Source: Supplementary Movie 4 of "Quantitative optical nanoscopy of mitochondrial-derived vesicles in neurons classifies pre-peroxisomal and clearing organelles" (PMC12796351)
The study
The authors use live STED super-resolution microscopy on cultured primary hippocampal neurons from embryonic rats (5 to 10 days in culture) to study the shape, make-up and behaviour of mitochondria and of small structures related to them, which ordinary confocal imaging cannot separate.

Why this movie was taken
It is part of the description of how mitochondrial membrane components are arranged in living neurons; no drug treatment is mentioned. It is a single-panel, two-colour STED time-lapse. Magenta is the outer mitochondrial membrane, labelled through the targeting peptide of OMP25. Green is COX8A, a subunit of respiratory complex IV in the inner membrane, fused to a SNAP-tag and labelled with a dye. Frames are 30 s apart; the printed clock (min:s) runs from 00:00 to 04:30. The printed scale bar is 1 µm (the written description says 500 nm, and 12 time points, but the file has 10 frames). A white arrowhead marks a spot at lower left; its meaning is not explained.

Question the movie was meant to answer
How do the inner and outer mitochondrial membranes behave relative to each other over a few minutes in a living neuron?

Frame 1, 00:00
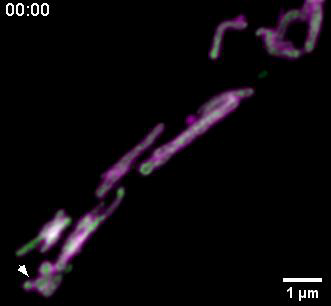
Mitochondria in a living hippocampal neuron are seen here with both of their membranes labelled. The outer membrane, carrying the OMP25 targeting peptide, faces the cytosol and hosts the fission, fusion and motor-adaptor machinery. The inner membrane folds into cristae, where complex IV, reported by COX8A, consumes oxygen and helps power ATP synthesis. The two usually move and divide together, but work in other cells shows that small vesicles can leave with one or both membranes [PMC10998583]. The time-lapse asks how closely they stay matched over minutes.

At the start, most mitochondria are separate tubes up to about 3.5 µm long, lying roughly parallel, probably along microtubules in a neurite. The outer membrane sheathes a COX8A-containing core along most of them, but the match is uneven. COX8A is enriched at several tips, and one mitochondrion extends a thin process whose OMP25 signal is only about a third of its parent's, yet slightly wider than the COX8A core, as a sheath would be. A small body beside the longest tube carries OMP25 with no detectable COX8A, and a faint isolated one shows the reverse. These could be mitochondria-derived vesicles or compositionally distinct domains, though uneven labelling could also explain them. At the arrowhead, a bud about 0.25 µm wide with COX8A inside is joined by OMP25 signal to a mitochondrial cluster; a single frame cannot say whether it is leaving, joining or stably attached.

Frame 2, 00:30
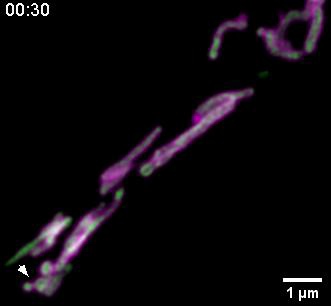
The mitochondria are reshaping locally, and the two membrane markers do not change equally. The thin COX8A-rich process near the arrowhead lengthens by roughly 0.4 µm in 30 s and tapers to a point, while the far end of its parent mitochondrion barely moves. Such one-sided extension suggests pulling along a microtubule, probably by a motor; in other cells KIF5B draws out thin mitochondrial tubules that extend and retract rapidly [PMC7478960]. OMP25 stays weak along the process but is detectable, and both markers dim toward the drawn-out tip, as expected if both membranes are stretched into a thinner tubule.

The OMP25-rich body beside the longest tube shifts about 0.2 µm and now abuts the end of a neighbouring side branch that has become more distinct. This could be contact, tethering or the start of fusion. The middle mitochondrion shortens by about 0.2 µm and widens to about 0.5 µm at one end, where OMP25 dominates. COX8A-rich tips persist, including one ring-shaped end, so these domains last at least 30 s. The arrowhead bud stays attached or closely apposed.

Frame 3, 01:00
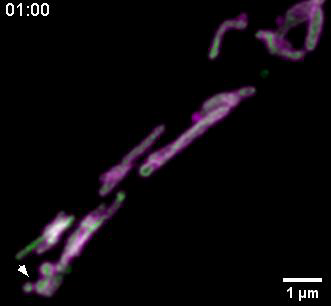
The thin COX8A-rich process has pulled back, so its earlier extension was reversible. Its tip retreats about 0.3 µm toward the parent mitochondrion, while the parent's far end shifts only about 0.1 µm the same way, so most of the change is real shortening. The pointed tip is now blunt, as expected if a motor let go and membrane tension drew the tubule in, though microtubule shrinkage or an opposing motor could do the same. Both markers brighten again at the thicker tip, in about the same proportion as before the extension, so the two membranes appear to have stretched and recoiled together. No labelled fragment remains where the tip had been, so the retraction did not visibly shed a vesicle.

Beside the longest tube, the side branch withdraws about 0.25 µm, leaving the OMP25-rich body in place against the main tube. Their contact was therefore transient, which argues against fusion there. The loop in the far cluster also reshapes, its arch spreading and one side thinning, and a second compact spot with OMP25 but almost no COX8A now stands out on the arch's outer side. The ring-shaped COX8A-rich tip and the arrowhead bud persist, with no sign of release.

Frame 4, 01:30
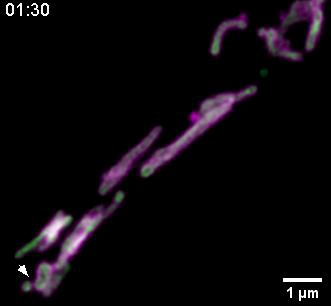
Two mitochondrial bodies in the cluster beside the arrowhead appear to become one. Two rounded profiles, each with COX8A inside an OMP25 border, are replaced by a single elongated body about 0.7 µm long, with COX8A running as a continuous rim around a dimmer centre and no partition visible. Fusion would explain this: mitofusins join the outer membranes, then OPA1 the inner ones, mixing their contents. Two lobes of one mitochondrion rounding out or rotating would look similar, so continuity in later frames matters. The adjacent bud stays within about 0.05 µm of its earlier position; OMP25 still bridges it to the cluster, while COX8A between them has been weaker since the first minute. Release is not established.

The middle mitochondrion smooths from a stepped shape into a taper as its OMP25-rich swelling spreads along the tube, whereas the COX8A-rich process hardly moves, so its retraction has paused. In the far cluster, the loop opens where its lower body had met the straight neighbouring mitochondrion. The OMP25 signal bridging them drops by more than half, and COX8A was barely present there, so what parted was a contact or an outer-membrane link, unless a shift out of focus hid it.

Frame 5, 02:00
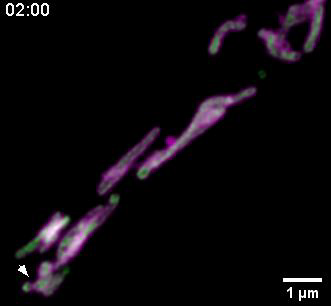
The OMP25-rich body travels about 0.9 µm along the longest mitochondrion in 30 s, toward its ring-shaped COX8A-rich tip, so it is a mobile structure rather than a fixed domain of that tube. Its identity across the gap is inferred, but only one such body lies beside this mitochondrion before and after. It stays compact and close to the tube's edge with no detectable COX8A, consistent with an outer-membrane-derived vesicle, although its origin was not seen. It was probably carried on a microtubule beside the mitochondrion; sliding while tethered to the surface would look similar. Its new position is beside a thinned stretch of shaft, which does not by itself indicate fission. Further along, the side branch now looks continuous with the shaft, through fusion or rearranged overlap.

In the arrowhead cluster, the single elongated body again resolves into a rounded lobe and a lower mass, which weakens my earlier fusion reading: transient contact or lobes reorienting fits better. The bud remains, still bridged to the cluster by OMP25.

The neighbouring mitochondrion draws its COX8A-rich terminal bulb inward by about 0.15 µm while its neck broadens, so that domain survives the reshaping.

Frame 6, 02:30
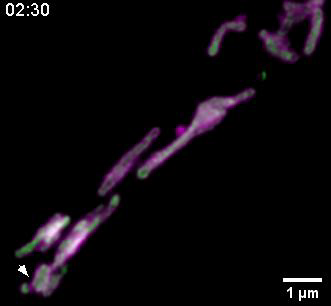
The OMP25-rich body reverses, moving back about 0.4 µm along the longest mitochondrion toward its broad region, after having travelled the other way in the previous interval. Turning round within a minute fits cargo engaged by opposing microtubule motors, though a body sliding back and forth on a tether could do the same. It remains compact, without detectable COX8A and close to the shaft, so membrane mixing with the tube is not evident.

In the broad region, the branch and shaft now form one smooth triangular body, strengthening the case for continuity, though overlap remains possible.

Beside the arrowhead, the cluster's rounded lobe again becomes an elongated body about 0.75 µm long with a COX8A-containing rim. Because this shape has come, gone and returned, reorienting lobes or repeated contact fits better than one lasting fusion. The bud barely shifts, but the two membranes now differ between it and the cluster: COX8A drops almost to background while OMP25 still bridges them. An outer-membrane neck without inner membrane would look like this, as would the blurred edges of two touching bodies.

The isolated COX8A body now shows clear OMP25 signal too, so its earlier lack of outer membrane was probably a matter of detection or focus.

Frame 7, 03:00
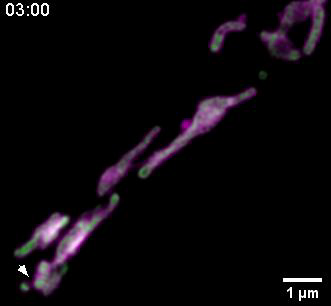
The middle mitochondrion moves width along its own length: the end nearest the arrowhead group rounds out to just over 0.4 µm while the rest thins, and both tips stay within about 0.1 µm. With its length nearly constant, this probably reflects redistribution of matrix volume and membrane, driven by tension or local cytoskeletal forces, though rotation of a flattened body could contribute. The same end swelled at 00:30. OMP25 dominates the swelling, but COX8A relative to OMP25 is hardly changed, so nothing here shows cristae being displaced. One body in the far cluster rounds up with a dim interior, losing both markers alike, through swelling or a shift out of focus.

The OMP25-rich body slows, covering about 0.2 µm to reach the broad part of the longest mitochondrion. It remains compact and without detectable COX8A, with no evident merging.

At the arrowhead, the cluster re-forms separate lobes, again weakening lasting fusion. The COX8A gap to the bud is now about 0.2 µm, twice its starting width. OMP25 between them is at its weakest so far but still above the empty gaps between other mitochondria, so detachment is not shown. The isolated COX8A body persists, about 0.2 µm wide with OMP25 around it, as expected of a membrane-bound structure.

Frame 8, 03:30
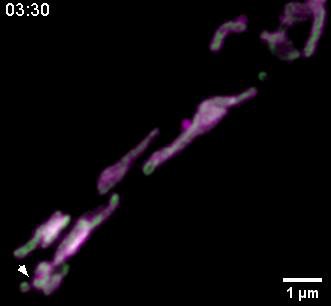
The longest mitochondrion draws in its COX8A-rich end by about 0.15 µm while its opposite tip stays put, so it shortens locally rather than being transported. The ring-shaped COX8A domain travels intact with the tip, and so appears anchored in the terminal inner membrane. Loss of a motor or tether, with membrane tension reeling the tip in, would explain this.

The OMP25-rich body has stopped beside the broad region. Tethering or a transport pause is likely; it remains compact, with no sign of merging.

The middle mitochondrion's swelling grows slightly, to about 0.45 µm, while its far half narrows further, so it has not relaxed and continues to gather width at one end. In the neighbouring mitochondrion, COX8A occupies a narrower strand along one side of the neck beside an OMP25-outlined, COX8A-poor shoulder, suggesting uneven crista packing, though overlap is possible.

The arrowhead bud barely moves. Its COX8A remains separate from the cluster's while dim OMP25 persists between them, so the bud is either held by a thin outer-membrane link or lies detached but very close. The adjacent cluster's COX8A-containing lobes become more distinct, with an OMP25-rich, COX8A-poor band between them, further weakening lasting fusion.

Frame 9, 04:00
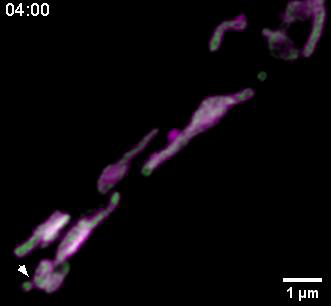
The OMP25-rich body resumes movement and reverses again, travelling about 0.45 µm along the longest mitochondrion, away from the broad region where it had paused. Stop, reversal and renewed movement are typical of cargo bound to opposing motors, probably dynein and kinesin, although sliding on a mobile tether remains possible. The body stays compact and without detectable COX8A, so it shows no sign of having merged there.

The longest mitochondrion reshapes, its angular broad region smoothing into a spindle while the thin tip beyond draws in about 0.1 µm, probably as membrane and matrix redistribute. The middle mitochondrion's swelling gathers into a more defined bulb above a narrow neck, still with sparse COX8A. In the far cluster, the rounded body and its link to the arch keep fading in both markers, more than the straight mitochondrion beside them, so swelling or a local focus change is likely.

The isolated COX8A body now resolves as a faint ring in both markers, suggesting a membrane-bound vesicle or tiny mitochondrion with inner and outer membranes. At the arrowhead, the bud shifts only about 0.05 µm toward the cluster and the OMP25 between them strengthens, which fits a persisting link or closer contact. The lobes again become less distinct; departure is still not seen.

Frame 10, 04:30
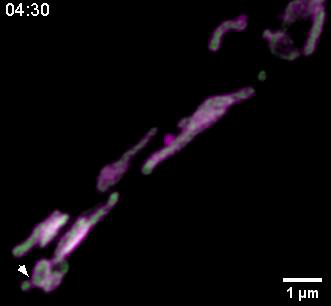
The longest mitochondrion puts out a short side protrusion, about 0.25 µm long, where its broad region narrows. It carries both OMP25 and COX8A, suggesting that both membranes extend together, perhaps pulled by a motor or organelle contact; a small neighbour moving into focus could look similar. It appears close to where the OMP25-rich body paused, but a causal link is only a guess. That body continues away from the broad region, slowing to about 0.2 µm over this interval, still compact and without detectable COX8A.

The middle mitochondrion's bulb keeps its width of nearly 0.5 µm but loses its sharp outline. The isolated COX8A body no longer resolves clearly as a ring, but it carries both markers more strongly than at the start, so it is better read as a small two-membrane body than as inner membrane alone. The arrowhead bud and cluster hold their places to within about 0.05 µm. OMP25 between them is again about as strong as in the bud itself, although their COX8A stays apart: an outer-membrane bridge or touching outlines would fit, and departure is never seen.

Over these minutes, the membranes mostly reshape together, while COX8A-rich tips and the OMP25-rich body keep distinct compositions.

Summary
Mitochondria in this hippocampal neuron keep two membranes in register. The outer one (OMP25) meets motors, tethers and the fission and fusion machinery, while the inner one (COX8A) carries complex IV. Most tubes stayed near their positions but reshaped continually. A COX8A-rich process extended by 00:30 and retracted by 01:00, leaving no visible fragment. The longest mitochondrion's side branch appeared continuous with its shaft by 02:00, formed a smooth triangular body by 02:30 and was a spindle from 04:00, although overlap was never excluded. The middle mitochondrion swelled at one end at 00:30, relaxed, and from 03:00 gathered its width there again, probably by redistributing matrix and membrane.

An OMP25-rich body without detectable COX8A travelled along the longest mitochondrion, moving 0.9 µm by 02:00, then reversing, pausing at 03:30 and reversing again. This fits motor-driven cargo, or sliding on a tether. At the arrowhead, COX8A between the bud and its cluster faded to background by 02:30, but OMP25 there only dimmed (02:30–03:30) and then recovered; the bud stayed within about 0.1 µm. The cluster's lobes merged and re-separated in outline, so lasting fusion is unlikely.

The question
The movie answers this partly. The two membranes mostly move and deform together: the process's extension and recoil (00:30–01:00), retraction of the longest mitochondrion's tip (03:30) and its side protrusion (04:30) involve both markers. Their proportions are nevertheless uneven, and some differences last. COX8A-rich tips keep about twice the field's COX8A-to-OMP25 ratio throughout, and the OMP25-rich body stays compact and without detectable COX8A while moving (00:00–04:30). Other differences change: the isolated COX8A body gains detectable OMP25 from 02:30, and the bud's COX8A parts from the cluster's while OMP25 still spans the gap. The last is the nearest the movie comes to the membranes separating, but blur between close outlines could mimic it. Neither vesicle formation nor departure was captured. Weak signal does not prove a membrane is absent, and 30 s intervals in one focal plane leave tethers, overlap and fusion unresolved.

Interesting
1. The process near the arrowhead starts thin and OMP25-poor (00:00–02:00), then thickens and gains OMP25 steadily from 02:30, its OMP25-to-COX8A ratio rising from about 0.6 to 0.9. The outer-membrane marker may enter slowly through a narrow neck. The change is clear, its cause uncertain: widening or focus could contribute. Photobleaching recovery of OMP25, with a second outer-membrane marker, would test it.

2. The middle mitochondrion and a far-cluster body round out (03:00–04:30). The far body loses almost half of both markers while a straight neighbour loses much less, but its COX8A-to-OMP25 ratio hardly changes, so this looks like swelling or a focus shift rather than selective loss of cristae. STED can damage mitochondria [PMC9907107], so light stress is possible. Varying light dose while imaging a crista dye and membrane potential in three dimensions would help.

3. The isolated COX8A body stays almost in place throughout, while the OMP25-rich body shuttles. The first probably has both membranes and the second may have only the outer one, so composition and transport could be linked, but with one example of each this is tentative. Pulling in other cells can separate the membranes and release outer-membrane-only vesicles [PMC10998583]. Faster three-dimensional imaging with TOM20, a matrix marker, lysosomes and microtubules, followed by correlative electron microscopy, could identify them.

